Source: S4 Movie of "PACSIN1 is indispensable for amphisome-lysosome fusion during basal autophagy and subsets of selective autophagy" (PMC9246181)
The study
The authors study PACSIN1, a membrane-binding F-BAR protein, and its possible role in autophagy, mostly in human cells. They also test sdpn-1, the C. elegans homolog of PACSINs, in living worms.

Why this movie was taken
It belongs to a bending (thrashing) assay. The worm is an sdpn-1(ok1667) mutant that also expresses human α-synuclein fused to YFP in its muscles, filmed at the day 5 adult stage. Companion movies show worms with normal sdpn-1 and the same transgene at day 5, and both genotypes at day 1. For the assay, worms were placed in M9 buffer, recorded for 30 s, and body thrashes counted. There is a single panel, which looks like transmitted light, with one worm in view; no fluorescence is apparent, so the YFP is not read here. Printed scale bar 1 mm. No clock is printed; the file has 240 frames, about 166 of them distinct, and whether it covers the full 30 s at real speed is not stated.

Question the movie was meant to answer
How does this worm move in liquid, and how often does its body bend during the recording?

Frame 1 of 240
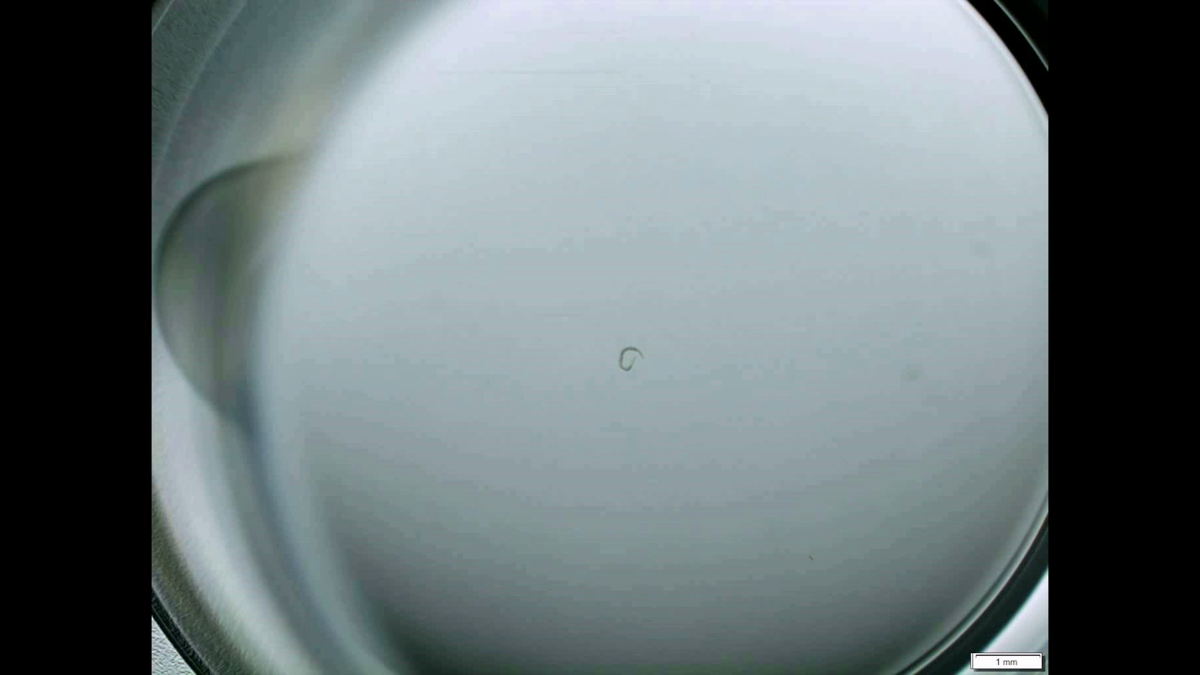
A swimming worm is driven by about 95 body-wall muscle cells in four strips, two dorsal and two ventral. In wild-type *C. elegans*, cholinergic motor neurons contract one side while GABAergic neurons relax the other; the sides then swap, throwing the body from one C-shaped bend into the opposite one, roughly twice a second in healthy young adults. Thrash rate therefore reads out nerve and muscle together. Here the muscles also carry human α-synuclein::YFP, an aggregation-prone protein that cells clear partly by autophagy, and the worm lacks normal SDPN-1, a membrane-shaping F-BAR protein. If SDPN-1 supports that clearance, its loss could let α-synuclein burden ageing muscle and slow the bending. PACSIN-family proteins also act in endocytic trafficking, so a slow swimmer could equally reflect altered neurons or muscle membranes.

At the start, the day 5 adult is bent deeply to one side, its body, just under 1 mm along its curve, forming an almost closed C with one end tucked inward. Muscle on the concave side is therefore probably shortened along much of its length, so this worm can still take up a strong bend. One frame cannot tell whether this is the peak of a thrash or a held coil, nor which end is the head.

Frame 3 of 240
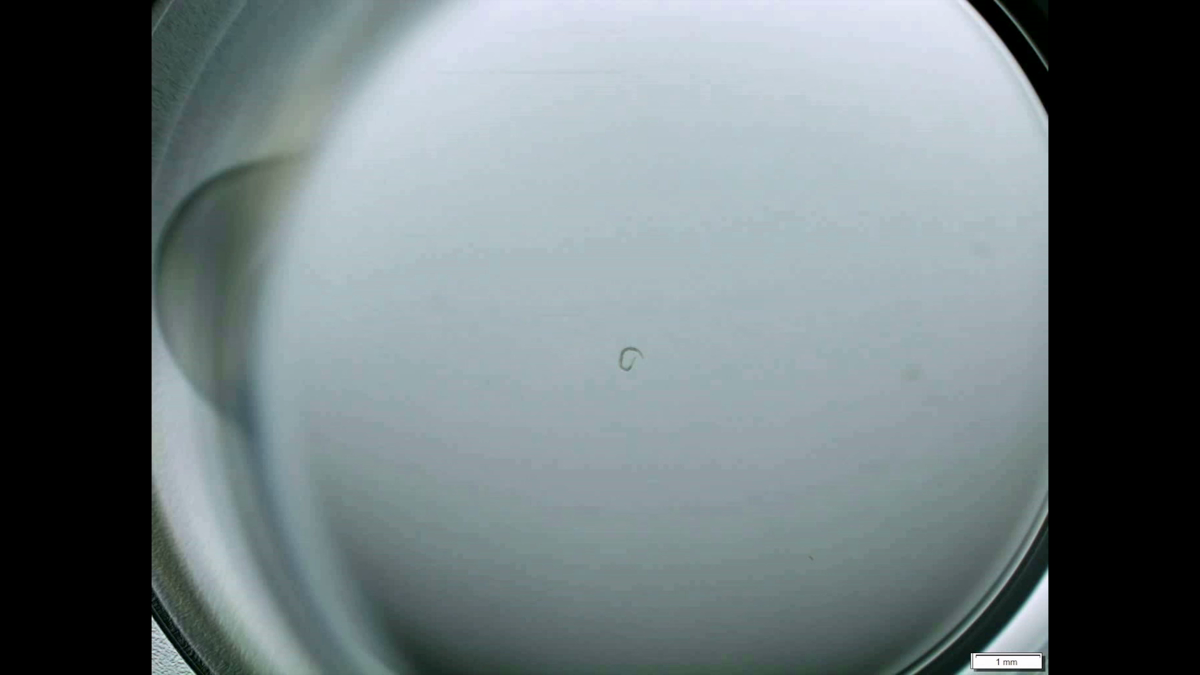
The worm cannot be said to move or to pause here, because these frames show one and the same image repeated. It appears in the same nearly closed C, with one end tucked inward and muscle on the concave side probably still shortened. In wild-type *C. elegans*, a healthy young adult thrashing about twice a second would pass through a good part of its cycle in the quarter of a second this interval would last if the 240 frames span 30 s, but no fresh image was recorded to test that. The unchanged outline is therefore no evidence for a pause at full bend or for slow motor output, and it cannot be blamed on α-synuclein or the loss of SDPN-1.

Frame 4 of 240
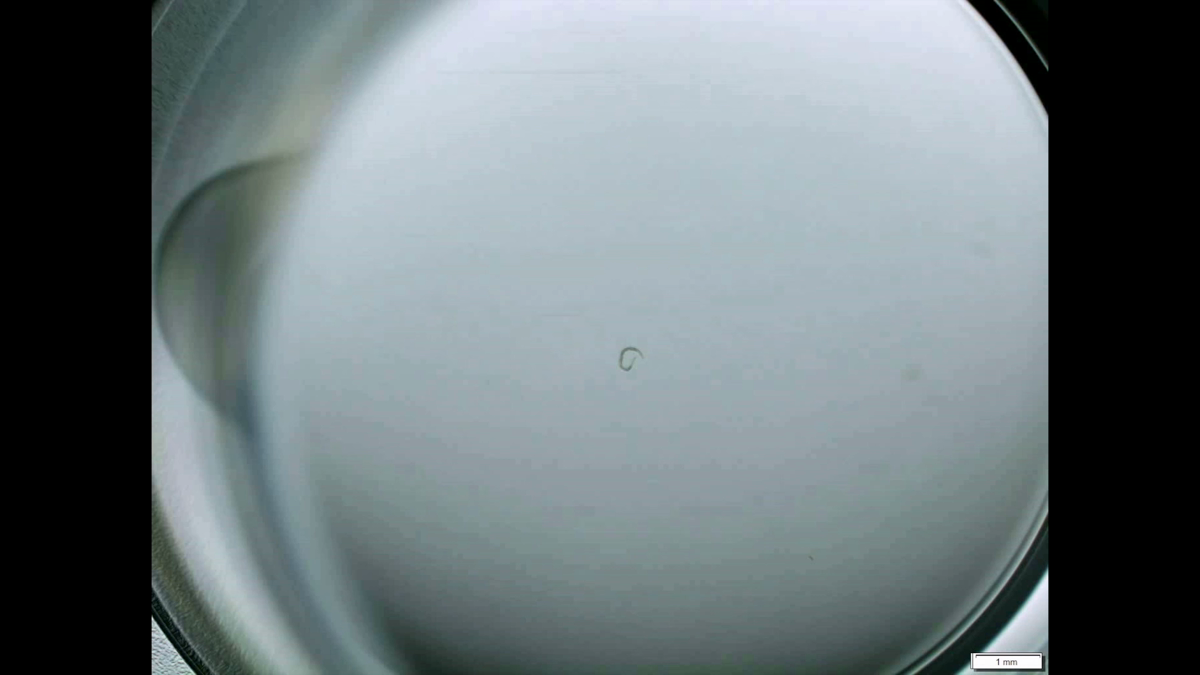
The worm is still shown in the same repeated image, a nearly closed C with one end tucked inward, so this step carries no new information about its muscles. It neither supports nor weakens a held bend. In this posture the concave-side muscle could be actively contracted, or the body could be resting passively in a curve between bouts of motor drive, and an outline alone cannot separate these. The worm's next real movement, whether it uncurls and crosses to the other side or stays coiled, will tell us more about its motor output.

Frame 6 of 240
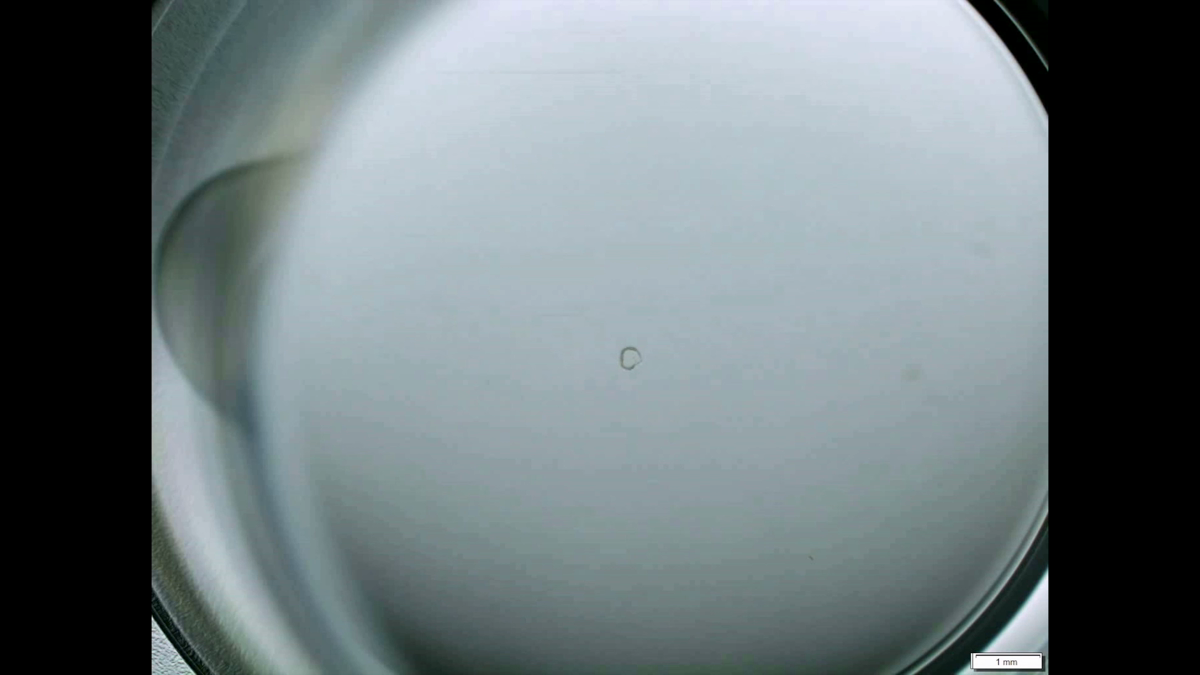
The worm is now moving, but deeper into the same bend rather than across to the other side. Its open end curls inward as the end that was tucked in swings out, so the C closes over two successive steps into a small ring with the ends meeting or overlapping. The C seen at the start was therefore not yet the deepest point of this bend.

The increased curl at the formerly open end suggests that motor neurons are still driving concave-side muscle there, while the outward swing of the other end suggests local relaxation or opposing contraction. Because the two ends change differently, a bend travelling along the body is more likely than uniform tightening or passive drift. Motor drive and muscle force are thus probably still present in this day 5 mutant despite the α-synuclein, but no side-to-side thrash has been completed. Whether it uncurls promptly or stays coiled will distinguish a deep swimming stroke from a coiling posture.

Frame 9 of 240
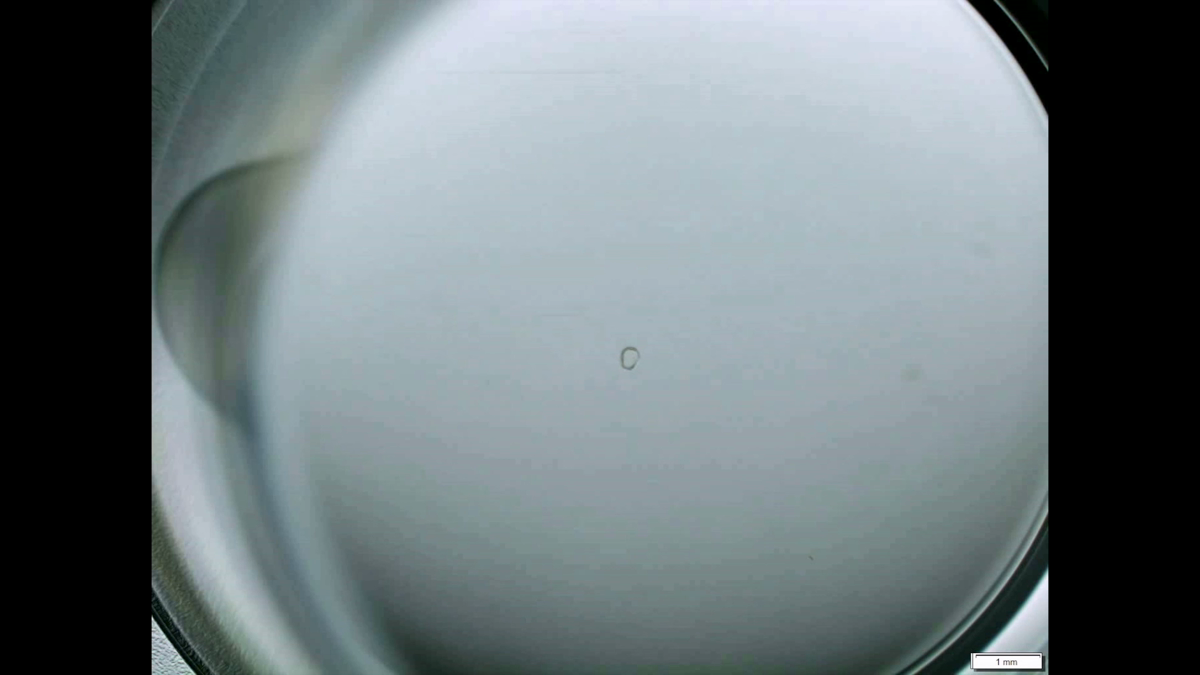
The worm tightens the same bend a little further instead of releasing it. The thin end that still stuck out from the ring has been drawn in against the rest of the body, leaving a closed, slightly narrower oval. Since the outline of the ring is about as long as the worm, the ends probably just meet or overlap slightly.

Muscle on the concave side is therefore probably still shortened along most of the body, and the outward swing seen earlier at one end has not grown into a bend toward the other side. This weakens the earlier suggestion of a travelling bend and makes sustained one-sided contraction, or coiling, more plausible. Prolonged excitation of one side or weak inhibition of it could produce this, as could slow muscle relaxation, and the outline cannot separate them. If the file spans 30 s at real speed, the worm has spent about a second on this side without a thrash, though a slow, deep stroke remains possible.

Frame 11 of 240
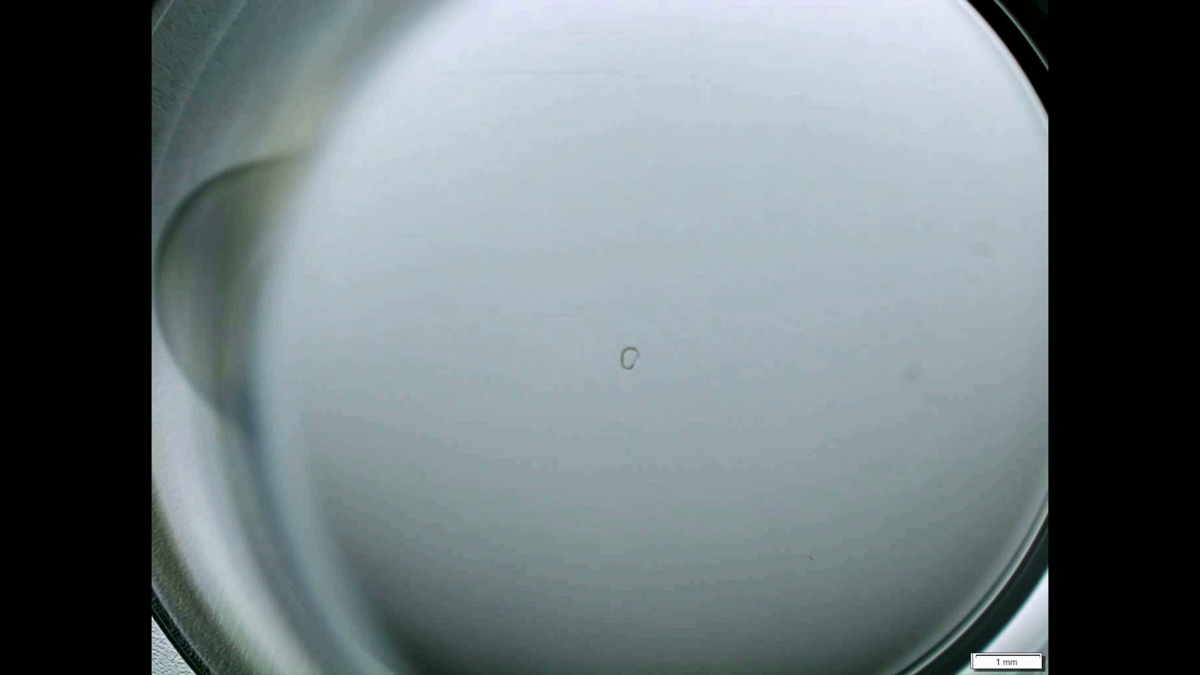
The worm tightens its coil slightly further where its two ends meet, and otherwise keeps its body in the same one-sided bend. The ring stays closed: the thin, faint tip of the end that was tucked in at the start draws further inward and comes to lie just inside the other tip, so the oval narrows while the thicker curve opposite stays put. Concave-side muscle near that end has therefore probably shortened a little more.

The images in this interval do differ slightly from one another, so the worm is holding this posture and not merely being shown in one repeated image. Small movement at the ends around a held midbody adds modest support for coiling over a swimming bend. It also argues against complete paralysis, but still cannot assign the posture to neurons, muscle, α-synuclein or the loss of SDPN-1.

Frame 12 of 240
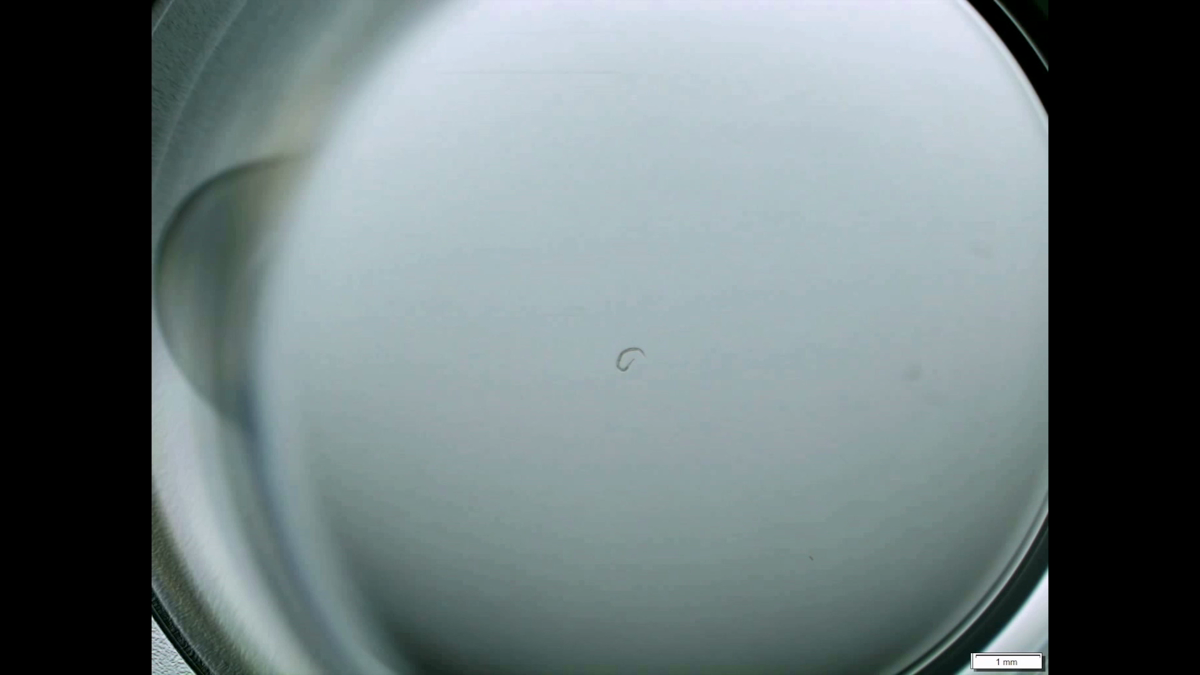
The worm is now releasing its coil: the closed ring opens into a hook, with both thin ends free and clearly apart. After the further tightening just before, this shows that the coil was not permanent.

The release is uneven. One arm swings outward and flattens, so concave-side muscle there has probably relaxed or been opposed by muscle on the other side, while a sharp bend remains near the opposite end, where muscle is probably still shortened. Curvature shifting along the body makes a travelling bend plausible again. Opposing muscle could drive the opening, but elastic recoil of the cuticle and pressurised body could contribute once contraction ends.

The change looks abrupt, but it is far larger than the steps around it in a file that repeats images unevenly, so movement may have been skipped and the speed of muscle relaxation cannot be read. The body is still concave on the same side, so no thrash is complete.

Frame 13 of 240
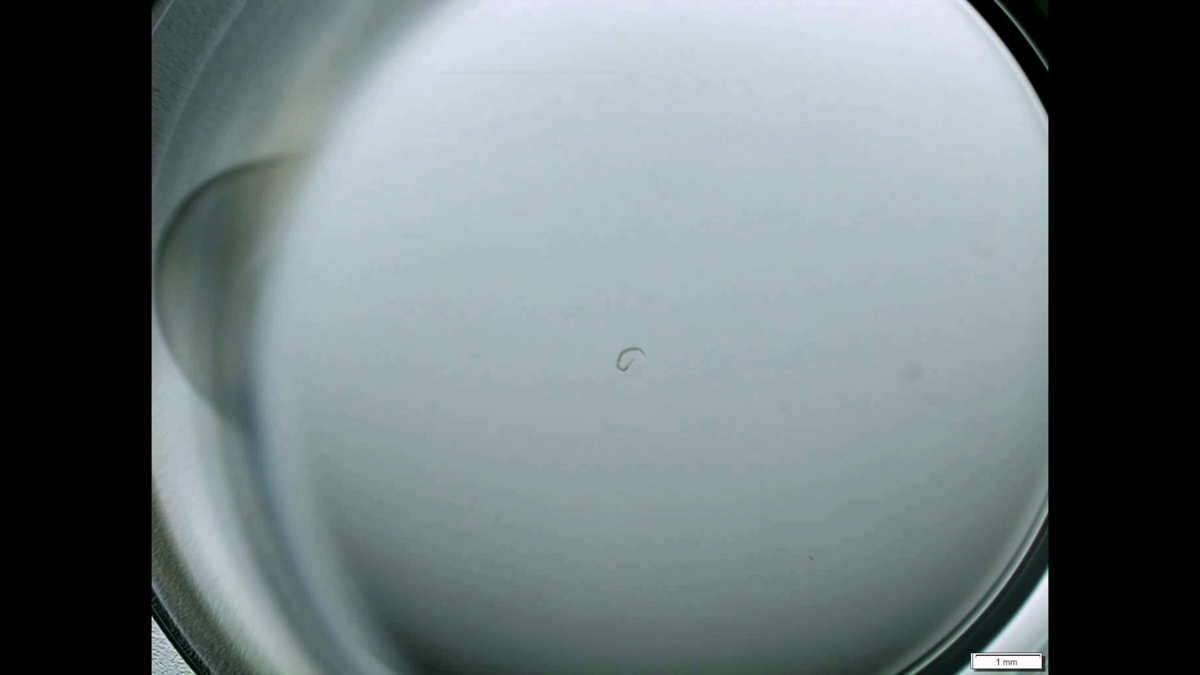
The worm's hook is unchanged because this image repeats the previous one, so it does not show a halt in the stroke. One arm remains partly extended and the sharp bend is still near the opposite end, where concave-side muscle is probably still shortened. The crossing to the other side has not been seen.

A jump to a new posture followed by a repeated image is what a skipping recording would give, so the apparently sudden uncoiling just before is probably slower movement packed into one step. It cannot separate opposing muscle contraction from elastic recoil as the cause of the opening, and says nothing yet about α-synuclein or loss of SDPN-1.

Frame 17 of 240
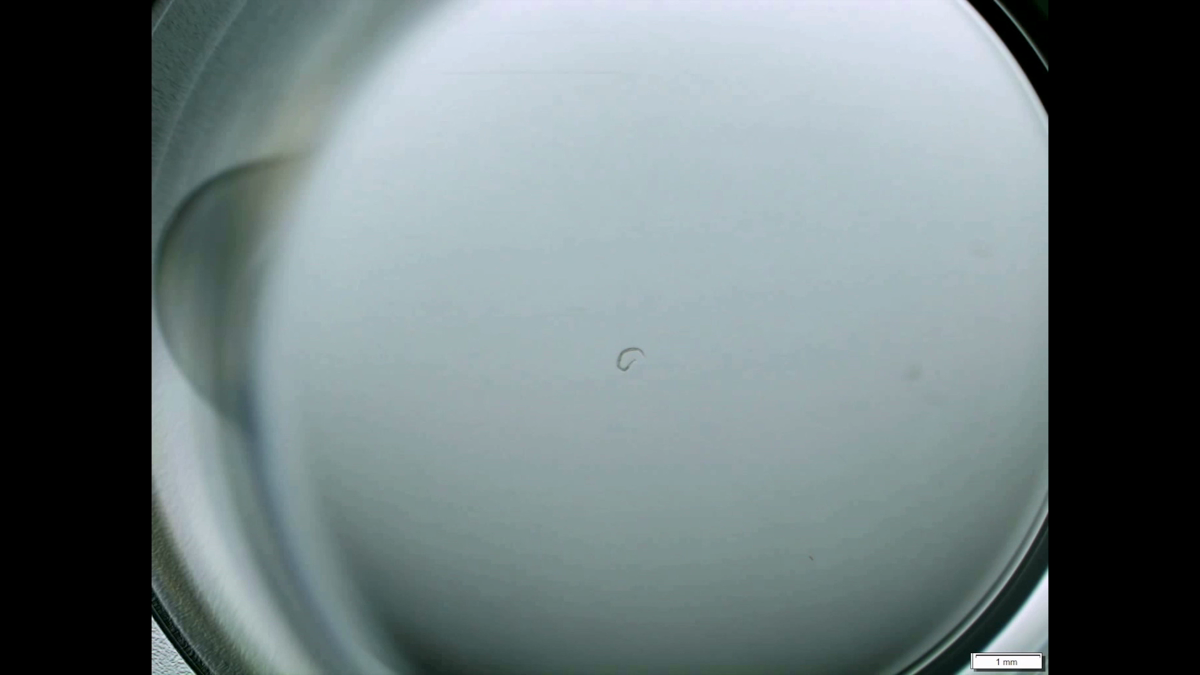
The worm makes one small movement at its ends while its body stays bent to the same side. Most of this interval repeats a single image, so the unchanged hook is not a stall. In the one new image at the end, the short arm beyond the sharp bend reaches out slightly, and the two thin tips sit a little closer together. The midbody stays put.

Concave-side muscle near the sharp bend may be starting to ease, though the shift is close to the limit of what this outline can show, and a slight tilt of the tips could contribute. Whether this is a small adjustment around a held bend or the start of further opening cannot be told from one step. No thrash is complete, and nothing here separates neurons from muscle as the cause of the slow exit from the coil.

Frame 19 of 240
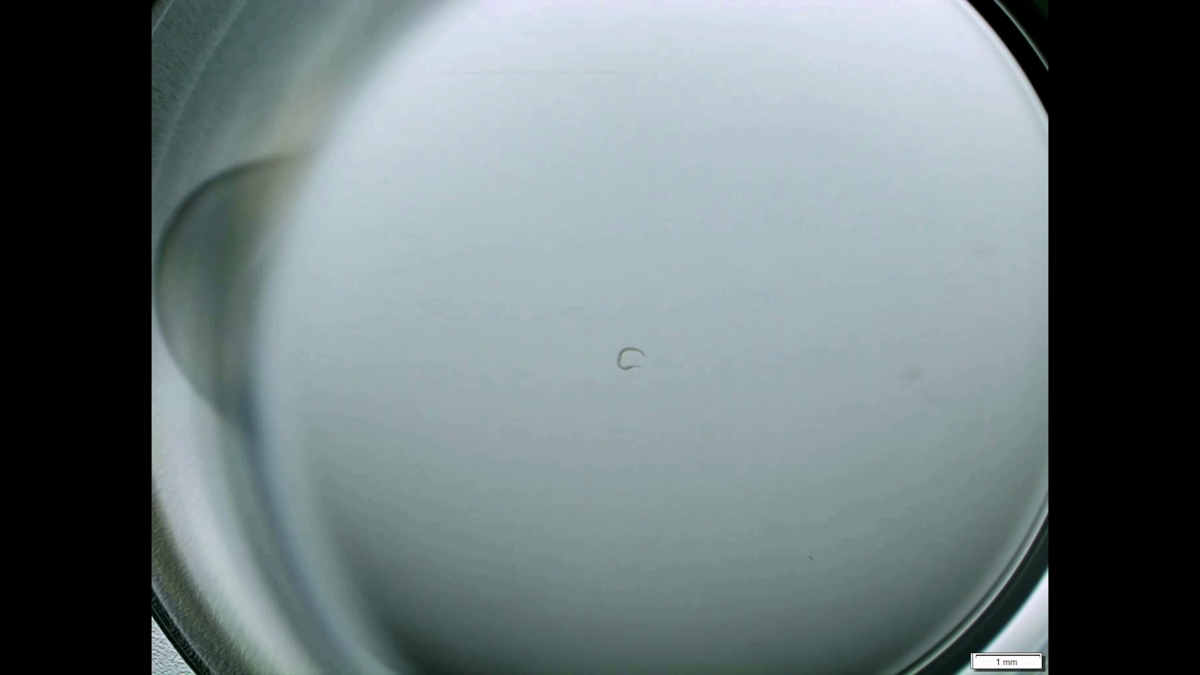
The worm is opening its bend further, this time at the end that had stayed most tightly flexed. Over two successive steps the short arm beyond the sharp bend swings outward, turning the hook into a rounded, open C, while the midbody and the longer arm barely move. Concave-side muscle near that bend has probably eased, or been opposed by muscle on the other side. The last stretch toward the tip looks nearly straight, perhaps very slightly reversed, which would hint at opposing contraction rather than recoil alone, but the outline is too faint there to be sure.

The slight outward reach noted in the previous interval now looks like the start of this movement. The two ends have opened one after the other, which suggests local, sequential control rather than paralysis. Most of the body is still curved to the same side, so no thrash is complete, and why the worm stayed coiled to this side for so long remains open.

